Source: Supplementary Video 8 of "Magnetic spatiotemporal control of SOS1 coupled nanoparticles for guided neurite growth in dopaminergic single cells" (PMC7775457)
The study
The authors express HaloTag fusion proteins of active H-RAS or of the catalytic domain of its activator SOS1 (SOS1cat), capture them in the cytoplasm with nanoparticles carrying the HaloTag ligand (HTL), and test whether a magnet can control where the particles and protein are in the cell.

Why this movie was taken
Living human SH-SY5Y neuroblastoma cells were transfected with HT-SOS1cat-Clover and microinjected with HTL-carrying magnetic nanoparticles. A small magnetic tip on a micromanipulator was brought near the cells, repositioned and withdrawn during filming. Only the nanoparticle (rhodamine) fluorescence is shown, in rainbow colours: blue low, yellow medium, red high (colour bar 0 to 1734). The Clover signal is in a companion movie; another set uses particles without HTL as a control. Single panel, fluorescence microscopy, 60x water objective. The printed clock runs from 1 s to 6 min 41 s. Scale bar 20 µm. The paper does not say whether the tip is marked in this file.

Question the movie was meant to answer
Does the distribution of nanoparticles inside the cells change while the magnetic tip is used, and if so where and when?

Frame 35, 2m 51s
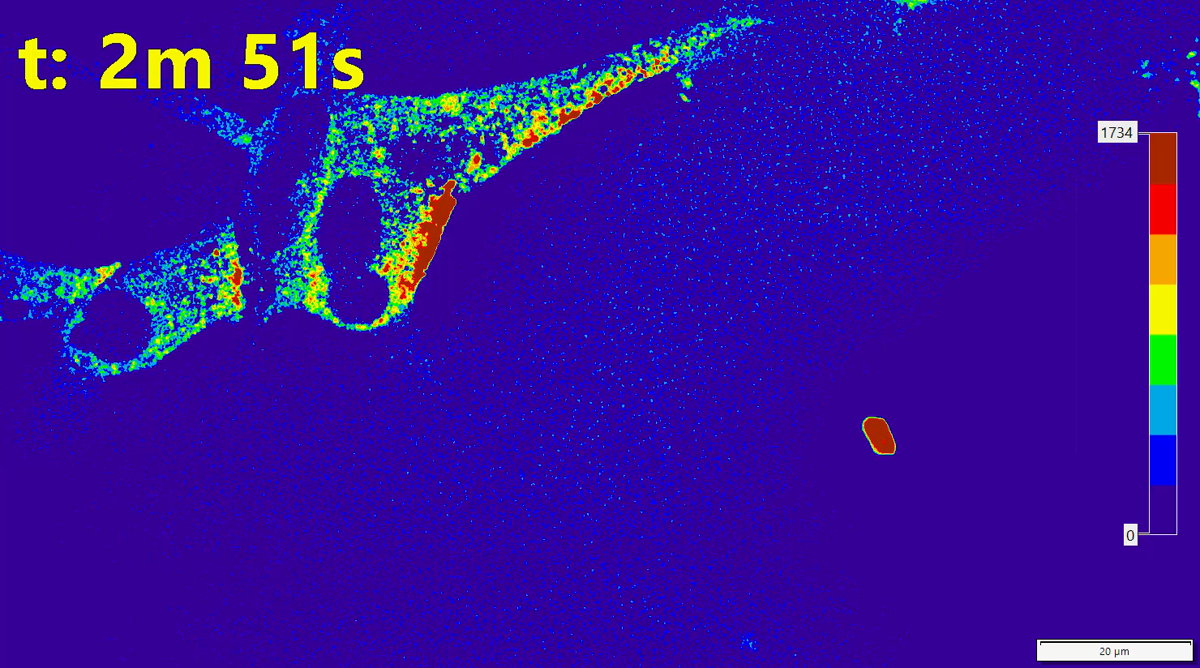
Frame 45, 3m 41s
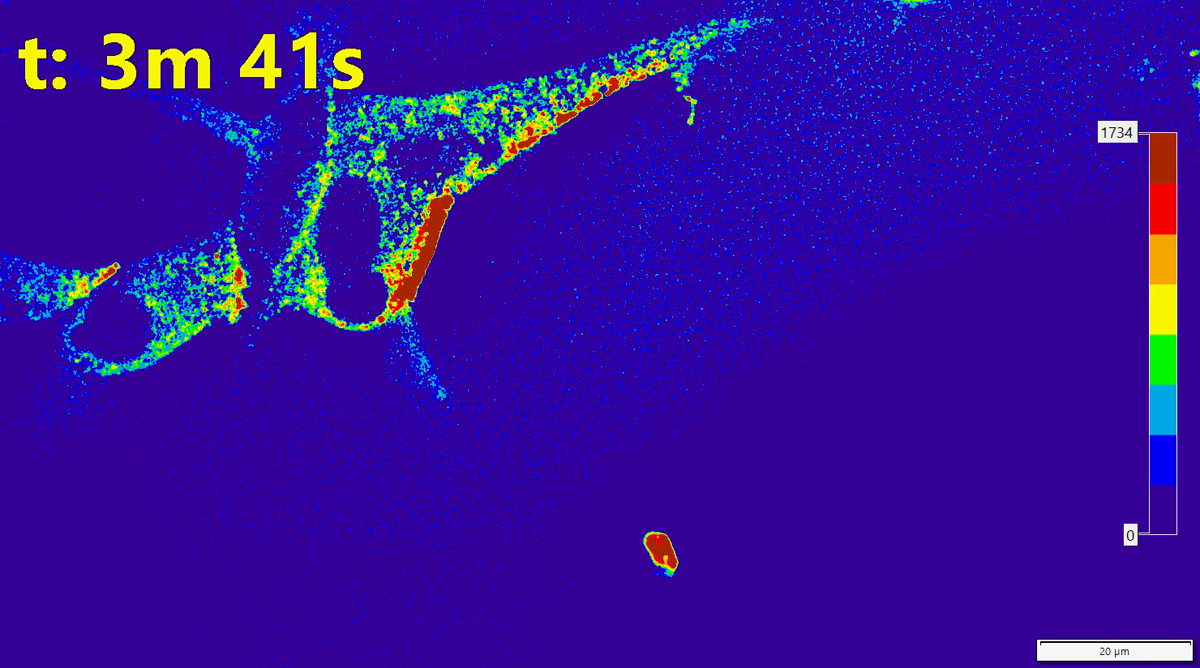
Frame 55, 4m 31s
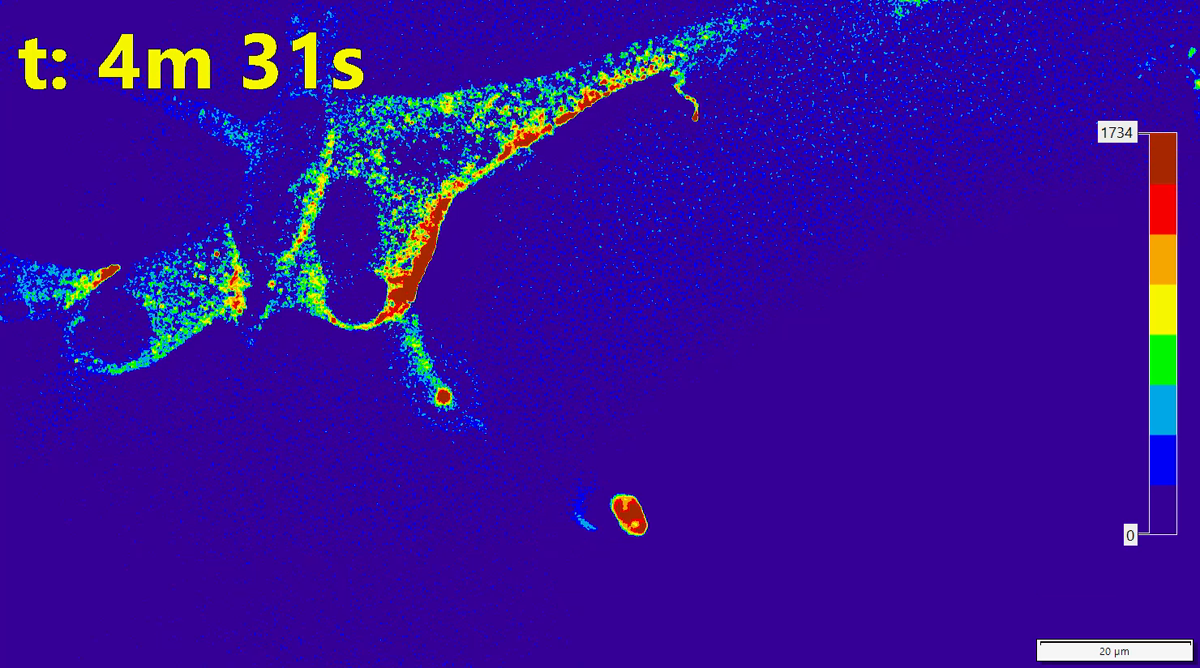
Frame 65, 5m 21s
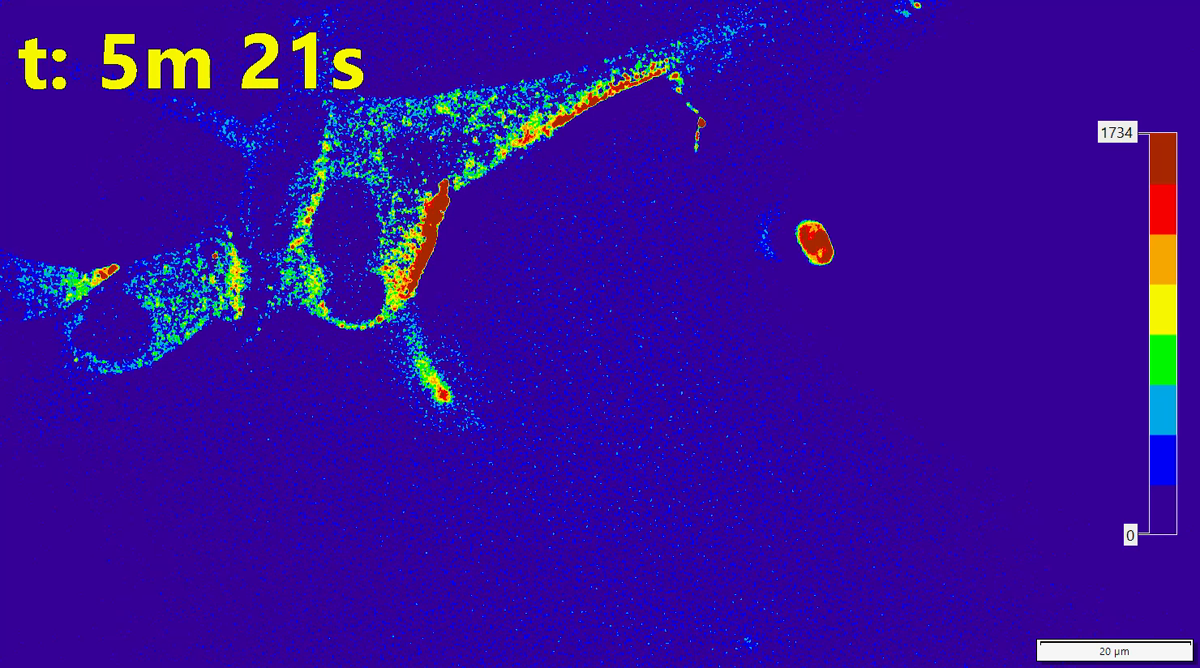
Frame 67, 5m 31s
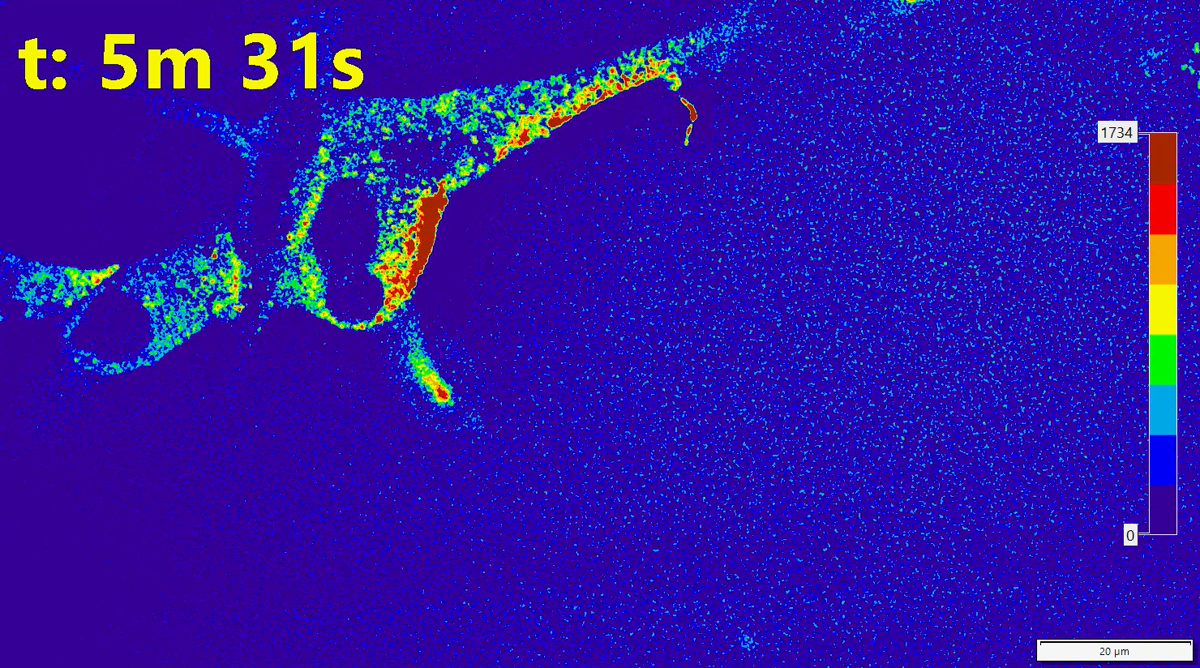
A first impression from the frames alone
A particle-loaded branch lengthens toward the magnet and swings back after withdrawal. Seen: only a short stub or spot is present here early. The branch lengthens during the pulls, its beads lie farther out as the tip passes (4m 51s to 5m 21s), and after withdrawal it curves and shifts back. Inference: force on the cargo may be carried into the membrane or cytoskeleton, so the magnet bends or extends the branch itself. It may even have drawn out a membrane tether. This matters because mechanical pulling could affect a fine process independently of any RAS signal. Filling of an existing, initially unlabelled branch explains the lengthening but not easily the swing back.

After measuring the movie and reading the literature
Magnet fills and perhaps bends existing branch
A hair-thin cell branch that seems to grow toward a magnet was largely already there and filled with particles; it did swing back by about 3 micrometres afterwards, but it also wandered nearly as far before loading, so magnetic bending is possible and not shown.

Three tests the first reader's idea needs cannot be run here: a membrane or actin label, a non-magnetic tip, and repeated withdrawals. One that could be run came out against it: sideways bend does not significantly follow tip position (rho 0.45, p 0.14, loaded frames) and tracks time instead.

The observation itself is real, in one branch of one cell through one withdrawal, and it is in the raw rhodamine movie as well as the rainbow version. Particle signal reaches about 3 µm early, 6 µm once the tip is below the cell and up to 10.5 µm when it passes close. After withdrawal the bead and the distal end both move left. The base also drifts left, from before withdrawal; net of that, 22-24 px (about 3 µm) of return remains over 80 s.

The lengthening is mostly filling. Clover, averaged before the tip is visible, already runs about 7 µm along the same line, well past the particles. In the no-ligand control cell a Clover-labelled branch keeps its end nearly fixed while particles fill it. That makes 2 of 2 branches where the protein could show it. The outermost 2-3.5 µm stays undecided, since Clover is too dim there.

The swing has a weaker cause. Before the outer branch was loaded it had already moved up to 16 px in 80 s, much of its rightward bend arose while the tip lay to the left or below, and the cell was retracting. For the magnet: the first 10 s after withdrawal hold the largest return step, and bead and end move together. I put release from the magnet at about 45%, and spontaneous motion close behind.

The best sign of force is different and was not in the original finding. With the tip about 16 µm away, one bead turned into a ring for two time points while the cell edge stayed sharp and the bead's total signal was kept, then it refocused. Lift of the loaded branch out of the focal plane is the inferred reading, about 60%. In the control field a thin particle-filled end shortened by about 2.5 µm in one step at the end of the pull (by eye); moving particles or refocusing could also do that.

Fig. 4h-j shows the branch unlabelled; the paper discusses and measures only the cell edge and the lower neurite. Mechanical pulling by endosomal particles is known (PMC7555211). What would be new is cytosolic particles deflecting a fine branch within seconds to minutes, which this movie suggests and does not establish. Nothing here tests RAS signalling or growth.

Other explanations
A. Spontaneous filopodial motion plus cell retraction: pre-loading movement is 72% as large as the return (15.9 vs 22.1 px), base drift starts before withdrawal. Against: needs coincidence with the ring and the first return step. About 40-45% as main cause of the swing.
B. Filling only, branch stationary: explains length, not common displacement of bead and end. About 10% as full account.
C. New tether drawn out: possible only for the outer 2-3.5 µm; untested. About 15%.
D. Flow or drag from the moving tip: no non-magnetic tip filmed; about 10%.
E. Ring caused by bead swelling or glare rather than lift: total signal and prompt recovery favour defocus, but no z-stack; about 25%.
F. Stage drift, whole-field refocus or colour scaling as cause: not supported.

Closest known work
Nearest opened: PMC7555211 (passages): endosomal magnetic particles pull the cell periphery; protrusions and neurites grow over hours and pre-existing PC12 processes retract. Left as new here: free cytosolic particles, one fine branch, possible deflection within seconds to minutes. PMC5962660 (review passages) lists force-mediated filopodia stretching and cites filopodial elongation by membrane-bound magnetic particles (PMC4691347, not openable). PMC6787644 (passages): same group, accumulation of injected particles in neurites with a tip; no bending in passages read. Abstracts only: PMC6689027 (filopodia pulled by laser-trapped beads), PMC3579816 (protrusion mechanics), PMC12227070 (magnetically moved endosomes drive actin protrusions).

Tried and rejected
My first draft put magnetic deflection at 70%; lowered after a check (null motion and tip-position tests went against it). Withdrawn: using the lower neurite as a strong negative control; its cargo moved only about 3 px from frame 65 to 81 but it is thicker and was about 38-50 µm from the tip at close approach, so it speaks mainly against drift. First lower-neurite tracks used a wrong box. Automatic measurement of the control's downward branch hit the box edge and was replaced by eye. Outer-branch rhodamine centroids before frame 43 are noise; the Clover point at frame 37 (-11 px) is a weak-signal outlier. No force or stiffness fit.

